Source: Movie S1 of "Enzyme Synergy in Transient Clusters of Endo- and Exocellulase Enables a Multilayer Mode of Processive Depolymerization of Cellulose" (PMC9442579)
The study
The authors use fast atomic force microscopy (AFM) in liquid at 35 °C to follow how enzymes from the wood-degrading fungus Trichoderma reesei act on single bacterial cellulose fibres adsorbed on graphite, and ask how chain end-cleaving exocellulases and internally cleaving endocellulases work together.

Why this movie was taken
It shows the complete T. reesei enzyme mixture, containing both enzyme types, on cellulose. No cells or fluorescent labels are present. The false-colour strip is an AFM height image: dark is low, bright is high. The height bar reads 10 nm in the first frame and 5 nm in the last, and the crop and magnification also change; whether both show the same fibre is not stated. Scale bar 100 nm. The drawings above, labelled Mode 1 and Mode 2, are schematics, not data (in the paper's figures magenta is exocellulase, green endocellulase); one can be dimmed. The printed clock runs from 00:00:00 to 00:09:51, probably h:min:s; imaging reached about 2 frames per second.

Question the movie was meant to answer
How does cellulose change over time with the whole enzyme mixture, where on it, and in what manner?

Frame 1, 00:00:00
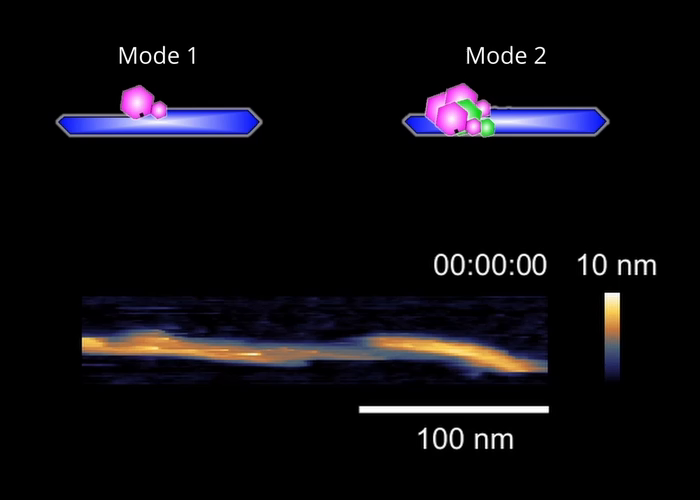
Bacterial cellulose is a bundle of parallel glucan chains, packed by hydrogen bonding and stacking into a crystal that hides most of its glycosidic bonds. The T. reesei mixture attacks it with two kinds of hydrolase. Exocellulases (mainly Cel7A and Cel6A) are known to thread a chain end into a tunnel and move along it, releasing cellobiose at each step. Endocellulases have open clefts and cut within accessible, less ordered chains, making new ends for the exocellulases. The experiment asks whether these enzymes work singly, peeling chains along the surface, or gather and cut deeper at particular sites, as the two schematics propose.

At time zero the fibre is still continuous along the roughly 245 nm in view and stands several nanometres above the graphite. It is not uniform: a lower, narrower stretch right of centre separates two taller segments. That dip could be a twist, looser packing, or erosion already under way; one frame cannot tell. Short, tall streaks on the left-hand segment may be enzymes moving during the scan, since a cellulase core is only about 5 nm across, but surface roughness or tip noise would look similar. No degradation can be judged yet; loss of height or width, or a break, would be the evidence.

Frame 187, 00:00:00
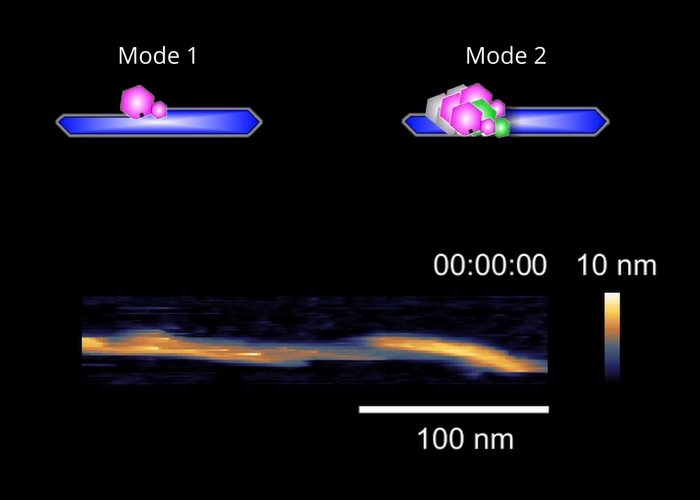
The cellulose has not changed yet: the clock stays at zero and the same height image is held, so the fibre keeps its two taller segments and the dip between them. This pause tells us nothing about enzyme stability or activity.

Meanwhile the drawings set out two hypotheses. In Mode 1 a lone exocellulase (probably a catalytic domain with its smaller binding module) runs along the fibre to its end, stripping only a thin surface layer. In Mode 2 several exocellulases and an endocellulase start to advance as a group, set deep into the fibre.

They predict different data. One chain layer is only about half a nanometre thick, so Mode 1 should lower a fibre several nanometres tall gradually along its length. Mode 2 should cut a deep local gap whose edge advances, probably because endocellulase cuts keep supplying chain ends where exocellulases are already crowded.

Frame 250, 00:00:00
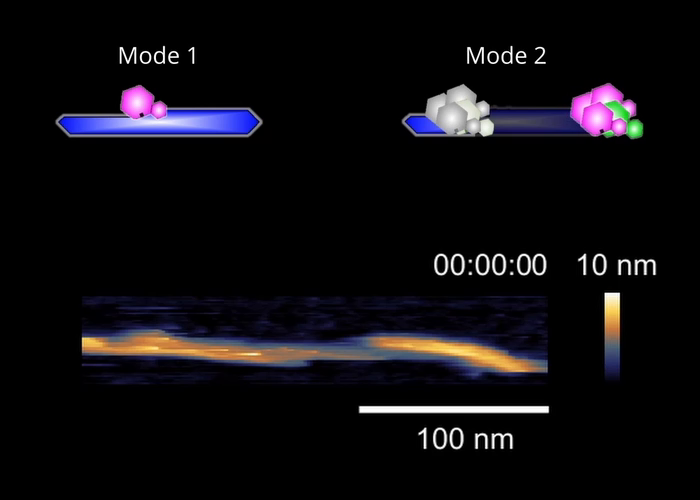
The cellulose is still unchanged: the clock remains at zero and the fibre keeps the same height profile, so nothing can yet be said about what the enzymes do to it.

The Mode 2 drawing now completes its hypothesis. The exocellulases and endocellulase travel together to the fibre's end, and the cellulose they crossed is drawn as removed through most or all of its thickness. The pale copy probably marks where the group started, with an intact stub behind it. This sharpens the earlier prediction: Mode 2 means one-way removal from a starting site to the fibre's end, not just a local gap.

One-way movement makes sense because chains in native cellulose lie parallel, and Cel7A is known to work from reducing ends while Cel6A works from non-reducing ends. A group led by one type should therefore travel one way. In the real fibre, the test is a steep edge that retreats steadily, leaving bare graphite behind it.

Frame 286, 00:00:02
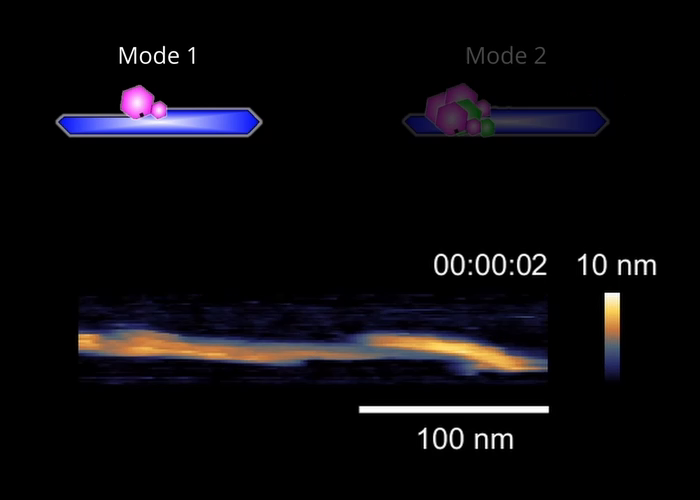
The clock has started, and the cellulose is essentially intact after two seconds with the enzymes: the fibre is continuous, keeps its two tall segments and shows no new break. The dip between them has not deepened, so rapid erosion there is unlikely, and a twist or looser packing now seems somewhat more likely, though two seconds cannot exclude slow loss.

The short, tall streaks on the left-hand segment are gone. An exocellulase may have moved on or detached, but with only one earlier image to compare, tip noise explains them equally well.

So little change is expected if enzymes are working singly. In other work moving Cel7A averages 3-7 nm per second, and most bound molecules sit still (PMC8390518), so one molecule would cover at most some 6-14 nm in this time and remove a single chain, a loss too small to stand out here. The authors dim Mode 2, assigning this stretch to Mode 1, but the fibre does not yet show surface thinning itself.

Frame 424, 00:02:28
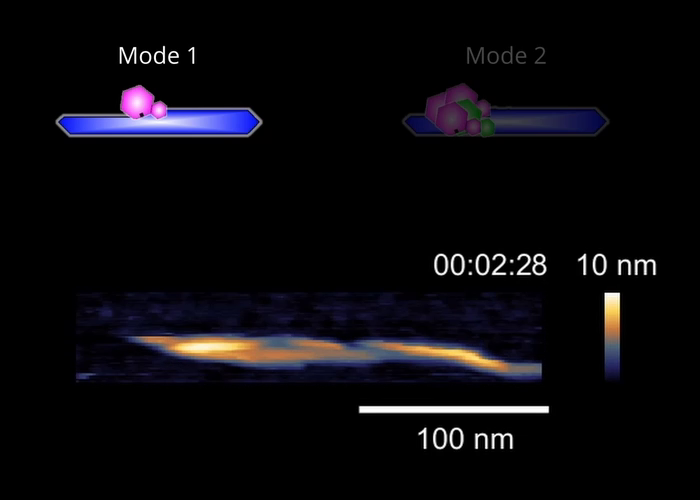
The cellulose mostly changes shape, and loses little. Over the first hundred seconds the fibre stays continuous while its right-hand segment slims and the part beyond it sinks by about 1 nm, as expected if single exocellulases keep peeling chains from the surface. This supports Mode 1, though a slow roll of the fibre could also narrow its profile.

Then, between the scans at 1:51 and 1:55, the left 25 nm or so empties through its full height, leaving graphite and a tapered tip that barely retreats by 2:28. This is probably not digestion. In the same step the cellulose behind the tip rises from about 6 to 9 nm and gains roughly the volume that the end lost, while the rest of the fibre keeps its size. The simplest reading is that the end came free and folded or twisted back over its neighbour, which also explains why two strands now separate further along and why a notch opens beside the central dip at the same moment. Enzymes may have freed it by cutting beyond the field of view, where the fibre continued; the scanning tip could also have pushed it.

A tall lump at that end came and went during the first minute and returned just before the change. It may be bound enzymes, or the strand starting to curl.

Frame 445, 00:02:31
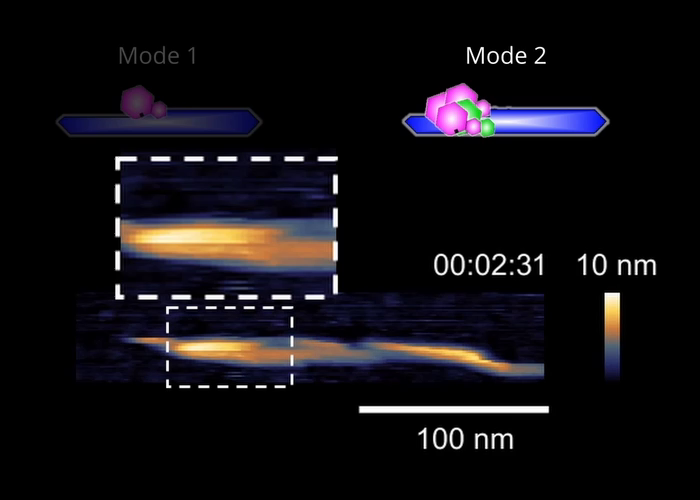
The cellulose has barely changed in these three seconds: the tall segment behind the tapered tip, the two strands beyond it and the notched dip all persist, with no deep gap or retreating edge. The tip looks slightly slimmer, but the difference is too small to call hydrolysis.

The authors now assign the fibre to Mode 2, having first circled the flank of the tall segment, then enlarged that segment and the place where the strands diverge. Just off the circled flank, faint single-line streaks lie on the graphite. They could be enzymes moving faster than the tip can trace them, perhaps arriving at the fibre, but scan noise looks the same, and height alone cannot tell exocellulase from endocellulase.

A strand junction would be a plausible starting site, because less tightly packed chains there should be open to endocellulase cuts, which would supply ends for nearby exocellulases. The test is whether this flank now loses cellulose through its depth.

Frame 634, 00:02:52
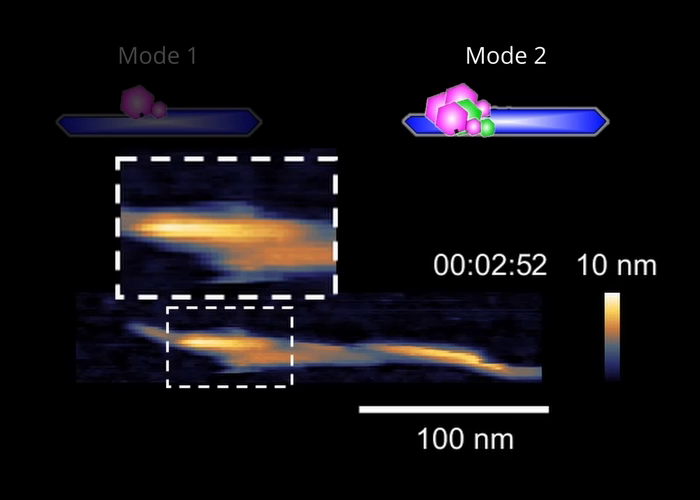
The cellulose rearranges near the freed end in a way that looks like Mode 2, but little of it is lost. The loose tall strand moves first: at 2:36 it blurs, at 2:37 it lies slanted across the segment, and it then swings back. Between 2:41 and 2:44 the lower strand's outline is cut back to a blunt step with graphite exposed behind it, while the upper strand beside it persists. From 2:44 to 2:52 the step shifts only about 5 nm further along the fibre, too little to establish a steady retreat.

Hydrolysis alone should make this stretch smaller. Instead the cellulose next to the tip shrinks by about a fifth while the adjoining stretch grows by at least as much, so the total here stays constant within the scan-to-scan scatter. Most of the apparent cut is therefore probably a strand sliding or rolling along its neighbour; loss of a few chains would be hidden.

A low protrusion, circled by the authors, appears on this flank about 30 nm along the fibre at 2:41, and another lies at the step from 2:44 onward. It may be a group of enzymes, either relocated or newly bound, but frayed chains could look the same, and height cannot show whether endocellulase is present. Bound enzyme would also add to the measured volume.

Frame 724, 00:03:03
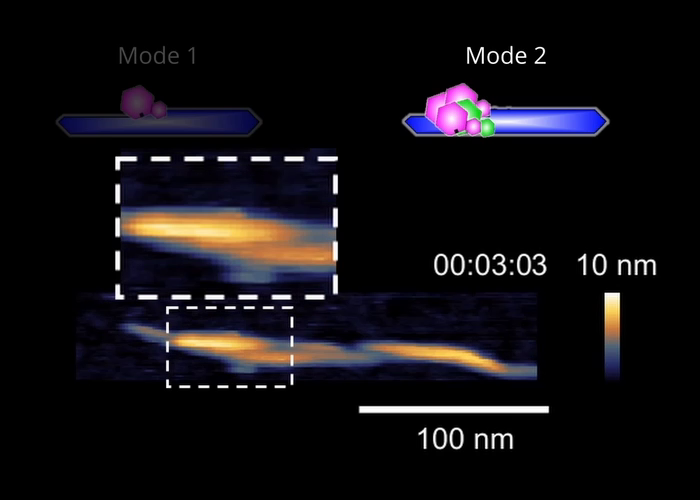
The cellulose of the lower strand keeps changing shape without measurable loss. At 2:52 the strand is broad; from about 2:59 its outer edge has sunk to a low shelf, and by 3:03 a narrower strand remains beside the taller one, with only a low patch about 15 nm long against its flank. Meanwhile the tall strand broadens, and the two strands together keep the same volume within a few per cent. Cellulose has therefore probably shifted or rolled from the lower strand toward the taller one, and any chains digested here are too few to detect.

The blunt step has become slanted, and its foot shifts both ways along the fibre, so the one-way removal drawn in Mode 2 is still not shown. A group of exocellulases digesting through a strand should leave less cellulose behind it.

The shelf and patch may be frayed chains, clustered enzymes or both. The tapered tip hardly changes, so the visible movement is concentrated on this flank, where the freed strand is least tightly held.

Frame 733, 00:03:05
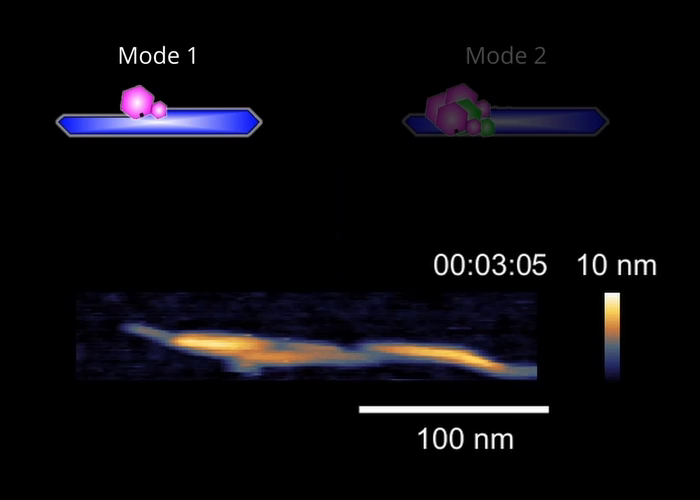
The cellulose has barely changed in these two seconds: the tall strand, the lower strand beside it, the tapered tip and the notched dip all remain, and no new break opens. The lower strand's cut end looks slightly fuller than before, which hydrolysis cannot produce; strand movement or arriving enzymes would explain it.

The low patch stays against that flank. A running exocellulase would have travelled some 6-14 nm in this time, but in single-molecule work most bound Cel7A does not move at all and sits for a minute or more (PMC8390518). A stationary patch therefore fits one or several idle enzymes as well as frayed chains.

The authors return this stretch to Mode 1, ending a Mode 2 episode of about half a minute. The cellulose does not show why: the stretch they enlarged holds about as much cellulose as when the episode began. If single exocellulases now peel the surface, the fibre should thin gradually, with no deep step advancing.

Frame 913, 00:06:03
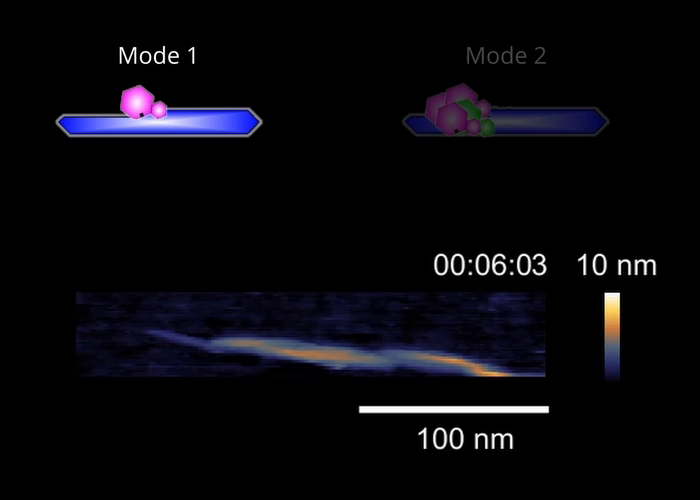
The cellulose thins along its whole visible length over these three minutes without breaking, and slightly more than half of it goes. The pace over most of the interval is what many single exocellulases peeling surface chains would give. This fits Mode 1: no full-depth step travels along the fibre, and the notched dip does not deepen into a cut.

Loss is uneven in place and time. The tall strand behind the tip still stands 8-9 nm high at 3:34 and falls to about 5 nm by 3:45. It goes first from its inner end, about 15 nm of its crest sinking by 3:36, and this stretch loses roughly a quarter of its volume in eleven seconds. Several layers lost that fast needs several enzymes side by side, or the loose strand slipping down and partly detaching. The two strands later become one slim ridge. The right-hand segment lowers more slowly. The low flank patch is gone by about 3:36.

On that right-hand segment a low protrusion, circled in three successive scans from 3:34 to 3:39, lies each time nearer the dip, about 18 nm in five seconds. Some 3-4 nm per second matches moving Cel7A in other work (PMC8390518), so it is a good candidate for a single running exocellulase, though it could be different molecules.

After 5:09 the base of the tip shrinks to a filament about 2 nm tall, and the full-height fibre starts about 20 nm further along. The filament persists, suggesting gradual stripping.

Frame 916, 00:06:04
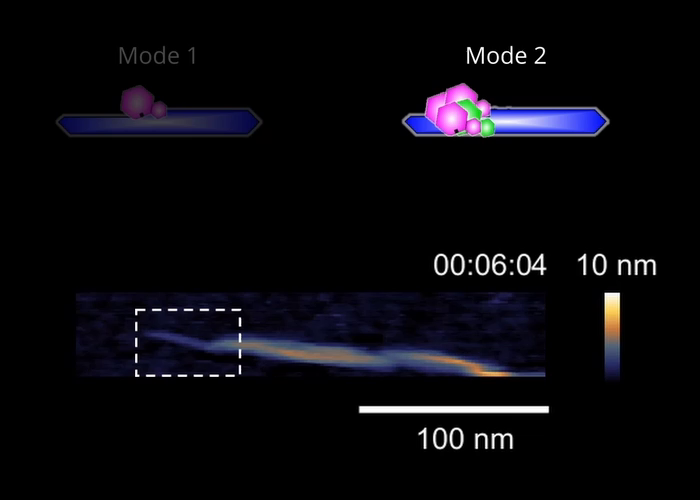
The cellulose has not measurably changed in this second. The thin filament still runs from the full-height fibre, which keeps its taller stretches and the dip between them, and small height differences along it are no larger than scan-to-scan flicker.

The authors now switch back to Mode 2 and box the filament together with the place where it meets the thicker fibre. That junction is a plausible place for enzymes to gather. Earlier stripping has left a slope there, probably exposing many chain ends side by side for exocellulases to thread, and looser chains that endocellulases could cut. No distinct new lump the size of an enzyme cluster stands out, although one pressed against the fibre's end could be hidden in its height.

If a group is working here, the full-height edge should now retreat steadily along the fibre. Loss of the filament alone would be weaker evidence, since single exocellulases could finish it or it could detach.

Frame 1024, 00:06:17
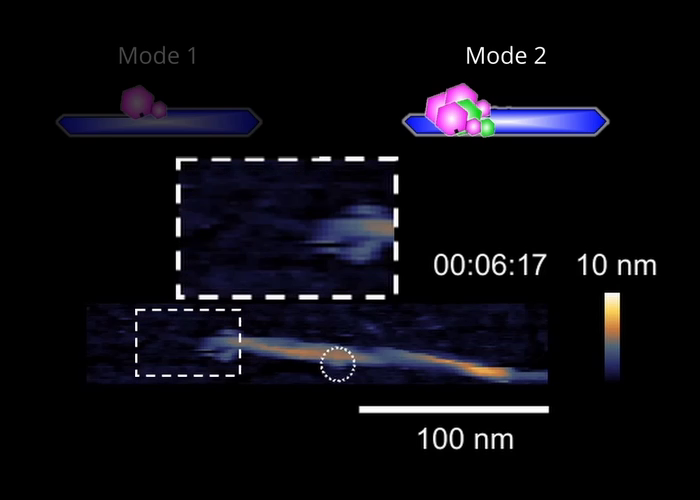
The cellulose loses its thin filament, about 35 nm long, within about two seconds, and probable enzymes sit on it beforehand. At 6:06 two lumps rising about 1 nm above it lie on its lower flank, one midway and one at the junction with the thicker fibre. By 6:08 both lie nearer the filament's free end, by about 7 and 4 nm, close to the pace of moving exocellulases. At 6:09 the filament is thinner and lowest near its tip; by 6:10 it has dropped from about 2 nm to a trace under 1 nm, while a taller cluster of lumps crowds the junction. Streaks still flicker along the trace at 6:13. Exocellulases travelling to the free end, supplied with ends by endocellulase cuts, could remove it this fast, although a filament this thin could also detach.

The full-height edge has hardly retreated, so deep removal of the main fibre is still unproven. Lumps gather at this end again at 6:16, and by 6:17 they flank it on both sides; enzymes are likely, frayed chains possible.

A circled protrusion on the lower flank lies about 30 nm further along at 6:14 than at 6:12, close to the central dip. One also lay near the dip at 6:05, so the later one may be another enzyme binding at a favoured site rather than one running at 15 nm per second. The fibre there shows no measurable loss.

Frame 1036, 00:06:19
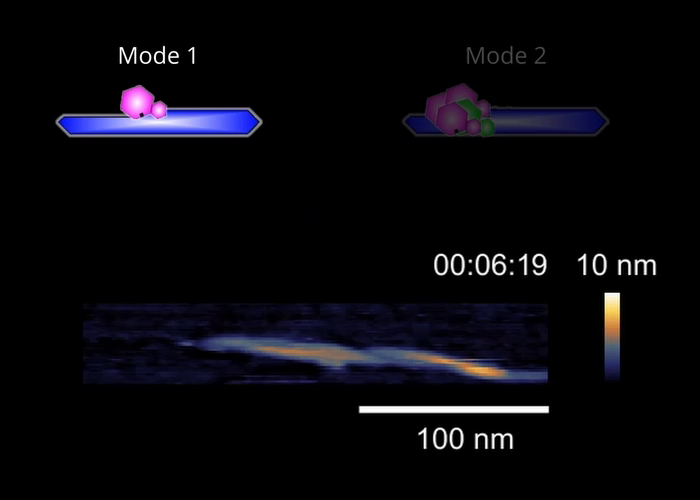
The cellulose is little changed in these two seconds, but the presumed enzyme group at its end seems to have broken up. The lumps that flanked the end on both sides are gone, leaving a low, smooth taper. Enzymes detaching or moving away would explain this most simply, although frayed chains folding back or being digested remain possible.

The fibre beyond the taper starts where it did before, within 2-3 nm, so the group left without cutting back the full-height edge. A wisp about 2 nm tall lies some 10 nm beyond the taper, where the filament was; it may be a loose chain or an enzyme caught in passing.

The protrusion near the central dip stays put and stands out more clearly, which fits an exocellulase sitting still, the state in which most bound Cel7A is found in other work (PMC8390518), or a small cluster. The authors return to Mode 1, making this second Mode 2 episode about 15 seconds long.

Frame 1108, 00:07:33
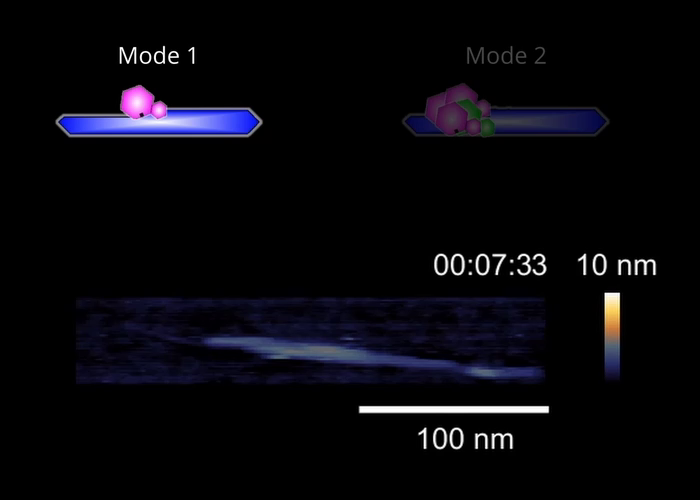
The cellulose now loses height mainly from its right-hand segment, while the left end stays almost in place. Loss is slow until about 6:59, then fast: by 7:21 the segment has lost more than half of its volume, falling from roughly 4-6 nm to a strip of about 2-3 nm, and 1.5 nm at its lowest, with a lump left at its far end. The left-hand body also lowers, but less.

The loss has a direction. The part next to the lump sinks first, by 7:09, and the low stretch then spreads toward the old dip by roughly 35 nm in ten seconds. That is 3-4 nm per second, the pace of moving Cel7A in other work (PMC8390518), and at 7:15 a circled protrusion sits at the advancing edge. The edge is about 2 nm tall, several chain layers, so several exocellulases probably advance together, more like Mode 2 than the Mode 1 the authors show here. It does not reach graphite, and a loosened strand peeling away would look similar. Simple flattening is less likely, because the segment does not broaden as it sinks.

The protrusion near the central dip is gone by 6:26. A faint bulge is circled where the segment begins at 6:57, probably an enzyme. Streaks over the remaining lump at 7:21 may be moving enzymes or loose chains. The old dip was not the weak point: the taller cellulose beyond it eroded instead.

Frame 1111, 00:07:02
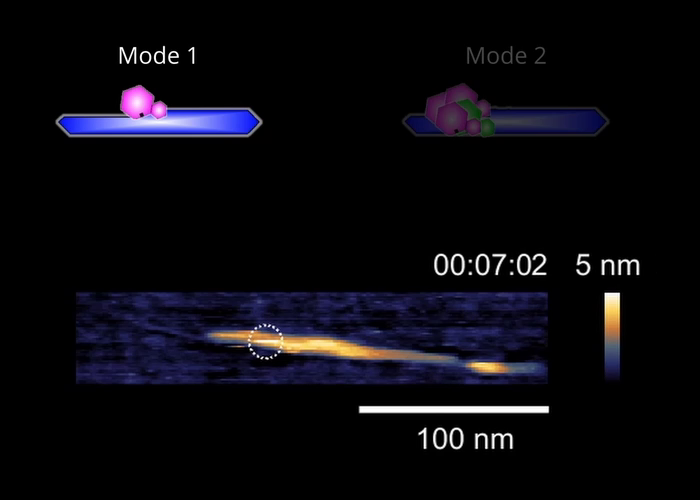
The cellulose is nearly unchanged, although the clock has stepped back to 7:02. The fibre has the thinned right-hand strip and far lump of the 7:33 image, not the tall segment it still had at 7:03, so this is a later moment with a mistaken clock, and no rate can be taken from this interval. The brighter look comes from halving the height range to 5 nm: the left-hand body still stands roughly 3-4 nm tall and its end has not retreated, so no regrowth has occurred.

The strip keeps the height it had, about 2 nm, and stays about 1.4 nm above the graphite at its lowest point just before the lump, so a few chain layers still connect the two. Enzymes have thinned that place without cutting through it.

The authors circle a short, tall streak on the upper surface, about 30 nm from the left end and 13 nm long. It is probably an enzyme, perhaps an exocellulase starting along the fibre, but it spans only a line or two and could be tip noise.

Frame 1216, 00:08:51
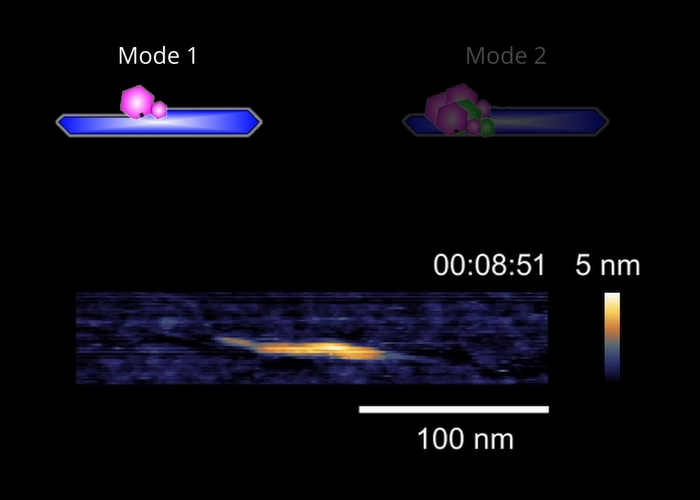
The cellulose keeps eroding from both ends toward a core that largely holds its height, fitting Mode 1. On the right, the far lump shrinks from 7:11 and is gone by 7:15, leaving a low, continuous strip where it stood; it was probably bound enzymes or a loose piece resting on remaining chains.

Loss then comes in a burst. At 7:57 the authors circle a tall spot at the strip's tip, probably an enzyme at its exposed end. By 8:04 the strip has shortened by about 25 nm from that end and sunk from about 2 nm to little more than 1 nm beside the core. That pace, some 4 nm per second, suits exocellulases entering at the tip, though detachment could contribute. Brief streaks near the strip at later scans may be visiting enzymes or tip noise. At 8:16 a circled bump sits on the core's lower flank without measurable loss there. The core's right end is now steeper but stays put until 8:51, so it does not show the full-depth advancing edge of Mode 2.

On the left, the last 20-25 nm thins from nearly 3 nm to a filament about 2 nm tall, mostly between 8:26 and 8:38, much as an earlier filament formed. Stripping at this end may again be exposing chain ends where a group could assemble.

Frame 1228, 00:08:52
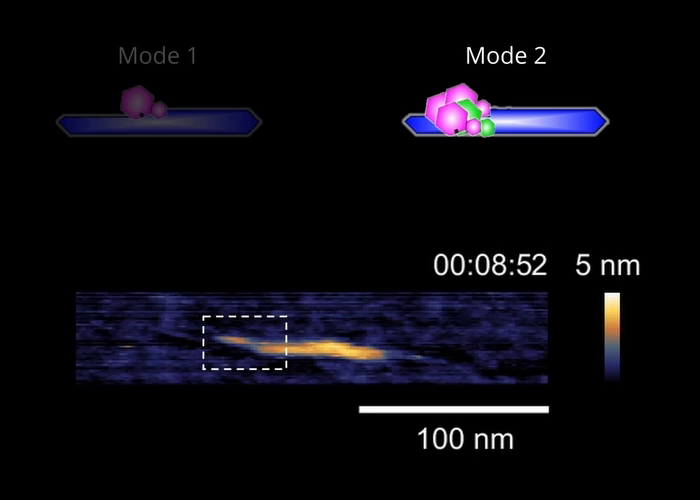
The cellulose has not measurably changed in this second. The filament, about 20 nm long, still extends from the left end of the core, which keeps its length and height, and small brightness differences along both are no larger than scan-to-scan flicker.

The authors switch to Mode 2 for a third time, boxing the filament and the adjoining part of the core. As at 6:04, the choice falls where surface stripping has left thin cellulose meeting thick, probably exposing many chain ends and looser chains. Exocellulases could load there side by side, with endocellulases cutting between them. No enzyme-sized lump stands out at the junction, so a group is not yet visible. A one-line streak on the graphite, about 45 nm beyond the filament's tip, could be a passing enzyme or tip noise.

The previous episode removed a filament without clearly moving the thick edge. The decisive test is now whether the core itself retreats through its full height.

